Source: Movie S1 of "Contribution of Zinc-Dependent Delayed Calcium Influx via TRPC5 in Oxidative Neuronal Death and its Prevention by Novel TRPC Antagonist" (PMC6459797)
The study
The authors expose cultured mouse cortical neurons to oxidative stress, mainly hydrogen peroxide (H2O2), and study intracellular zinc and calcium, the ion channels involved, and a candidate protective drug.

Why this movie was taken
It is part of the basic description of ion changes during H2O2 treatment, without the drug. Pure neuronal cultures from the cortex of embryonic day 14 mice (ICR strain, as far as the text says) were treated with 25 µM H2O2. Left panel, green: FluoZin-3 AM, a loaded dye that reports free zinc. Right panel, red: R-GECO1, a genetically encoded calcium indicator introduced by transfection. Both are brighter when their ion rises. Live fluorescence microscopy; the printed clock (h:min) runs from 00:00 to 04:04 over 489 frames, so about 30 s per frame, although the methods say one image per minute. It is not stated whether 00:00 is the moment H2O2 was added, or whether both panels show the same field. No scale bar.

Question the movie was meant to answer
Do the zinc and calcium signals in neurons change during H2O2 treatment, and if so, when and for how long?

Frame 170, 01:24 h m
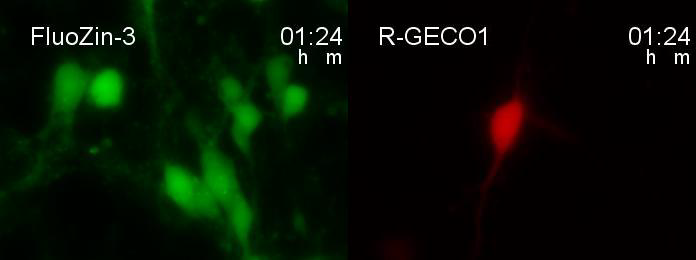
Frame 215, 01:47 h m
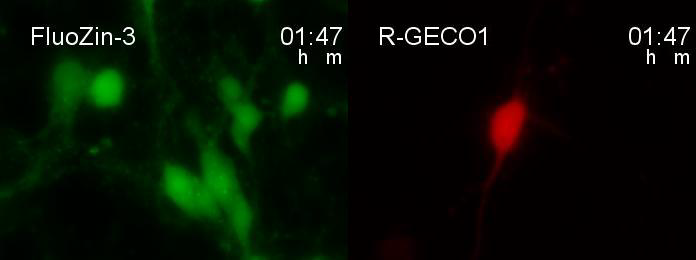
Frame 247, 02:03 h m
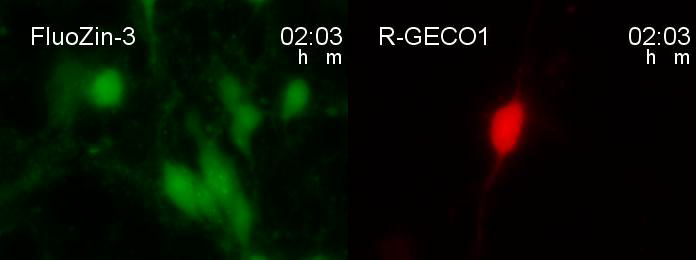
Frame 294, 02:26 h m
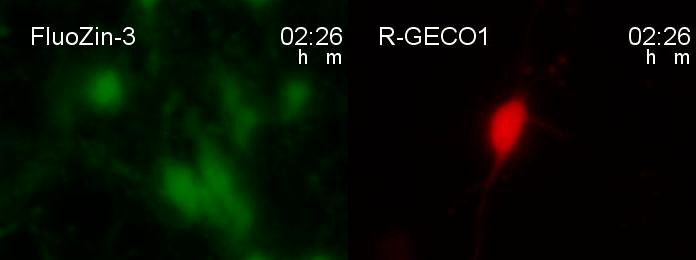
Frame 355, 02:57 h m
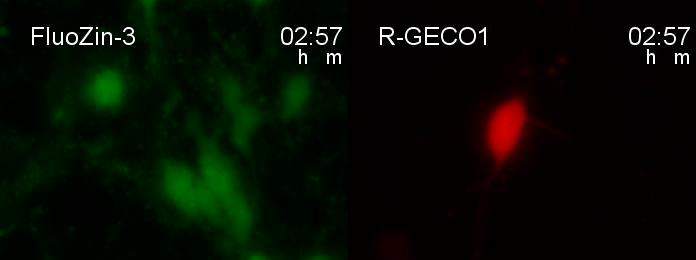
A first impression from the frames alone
Two zinc-loaded cells begin losing signal within minutes of each other but with very different kinetics. Seen: the far-side soma vanishes between about 01:38 and 01:47, while the neuron touching the brightest soma starts to fade near 01:36 and declines smoothly and ever more slowly for over an hour. Immediate neighbours of both remain visible. Inference: the first fits gross rupture or detachment. The second resembles roughly first-order escape of a small dye through a small or partial leak, or strong zinc clearance. The shared onset between distant cells could be chance or a common late insult such as released glutamate or exhausted antioxidant capacity. One death programme with a single membrane-failure step would not easily give both shapes.

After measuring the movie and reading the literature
Two stressed neurons lose zinc signal very differently
In one movie of neurons treated with hydrogen peroxide, two of nine measured cell bodies begin to lose their zinc-dye glow within about two minutes of each other, one swelling slightly and going dark in minutes and the other fading over more than an hour, for reasons the dye alone cannot tell.

First, what cannot be tested: FluoZin-3 alone does not separate lost dye from lost zinc. No membrane marker, zinc-insensitive dye or second movie exists, so the causes below are inference.

Neurons loaded with a zinc dye brightened after H2O2, and most then dimmed slowly together. Two of nine measured cell bodies did not. The first reader's description of them holds, with corrected timing.

The upper far-side soma brightened long after its neighbours had levelled off. From 01:38 it spread while its summed signal still rose; real loss began at about 01:41 and was over in about four minutes, running from its top to its bottom. The neuron beside the brightest soma broke from its plateau at about 01:40, sped up for ten minutes, then lost about 4% per minute for most of an hour. The other seven somata show no comparable break. Background and fibres stay steady, no frames repeat, and defocus comes later.

An unbiased map of rapid loss added two small, distant structures that widen and vanish in the same minutes. Their summed signal begins to fall 1-1.5 min before that of the fast soma. They could be swollen processes of the same neuron, but I found no connecting loss toward the upper one, only a faint ridge toward the lower one, and the upper one moves as it goes. One neuron is therefore an even bet.

Swelling with conserved signal, then rapid loss to floor, fits abrupt membrane permeabilisation better than detachment, one of the reader's two options. The slow cell fits a small leak, but zinc clearance would look the same. The argument that one death programme could not easily give both shapes is weak: small membrane lesions precede full rupture in ferroptosis, and swelling triggers the same membrane protein in H2O2-induced necrosis. The near-shared onset could be chance, at a few per cent before allowing for choosing the pair afterwards. A signal spreading from the fast cell is unlikely, since the slow cell did not start later and nearer cells were spared.

The source paper shows neither cell. Its Fig 3a gives a cropped cluster and a mean trace said to return to baseline; its death data are end-point. Some of that return could be lost dye, though only two of nine somata here suggest it. H2O2-induced swellings and severing at 90-120 min and rupture of ion-loaded axonal swellings are known. What is left as new is one fast and one slow loss in one field: a modest case, worth a test with a zinc-insensitive dye and propidium iodide.

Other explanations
1. Zinc export or buffering in the slow cell, dye retained: about 30%. For: all cells decline after their peak, and the paper reads this as zinc returning to baseline. Against: a sharp break in this cell only (1 of 8 somata apart from the fast one).
2. Slow cell leaving focus, thinning or lifting: about 15%. For: its outer edge moves from x 56 to 52. Against: the adjacent soma stays sharp until about frame 265, and the box sum falls from 213 to 144, frames 190-230.
3. Fast soma detached or drifted: under 10%. Against: it spreads in place. For: the top spot, if it is the same cell, does move.
4. Three separate objects bursting together (blebs, debris, other cells): about 40%. For: no clear link, unequal rises, movement of the top spot. Against: onset within about 1.5 min.
5. Bleaching, lamp, video artefact: under 3%.
6. Diffusible signal from the fast cell injuring the slow one: under 5%. The slow cell's break is no later than the fast soma's loss, and seven other somata, some far nearer, show no such break.

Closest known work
Nearest: PMC7508847 (passages read): calcium-rich axonal spheroids grow, rupture and admit 3 kDa more readily than 70 kDa dextran before axon breakdown. Same: swellings load with an ion and then lose it. Differs: cut sympathetic axons, calcium, no soma.
PMC3373918 (abstract read): H2O2 on adult mouse cortical neurons gives axonal spheroids from 15 min and severing at them at 90-120 min; here loss is at 100-105 min on the movie clock. Differs: calcium, no soma timing.
PMC10987646 (passages read): in ferroptosis, swelling, then small NINJ1 lesions, then full rupture; the Fluo-8 signal peaks and falls, preloaded 3 kDa dextran escapes. Differs: macrophages, fibroblasts, HeLa.
PMC10657445 (passages read): swelling triggers NINJ1 in H2O2-induced necrosis, in mouse fibroblasts.
PMC5732979 (passages read): FluoZin-3 rise in H2O2-treated hippocampal neurons, imaged for 30 min only.
PMC2988061 and PMC9313431: opened; nothing on dye-loss kinetics in the passages returned.
Left as new: only the pairing of a fast and a slow FluoZin-3 loss with near-shared onset in one H2O2-treated field, n = 1 each.

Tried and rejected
Single exponential for the whole curve of either cell. Global step, repeats or bleaching. A field-wide break at frame 200: the five reference cells bend only mildly, at 207-212 with wide intervals, and the seven unaffected somata have their strongest breaks at scattered times. My own earlier claim that swellings empty 2 min before the soma because they are thin: narrowed, since loss onset differs by only 1-1.5 min and the lower soma empties last without being thicker. A proven neurite link: not found. Linking green loss to the R-GECO1 rise (frames 163-175): the red soma has no green counterpart, red shows no jump at frame 87, late focus correlation is -0.27; the panels may be different fields. Apparent loss at (336,109): defocus.

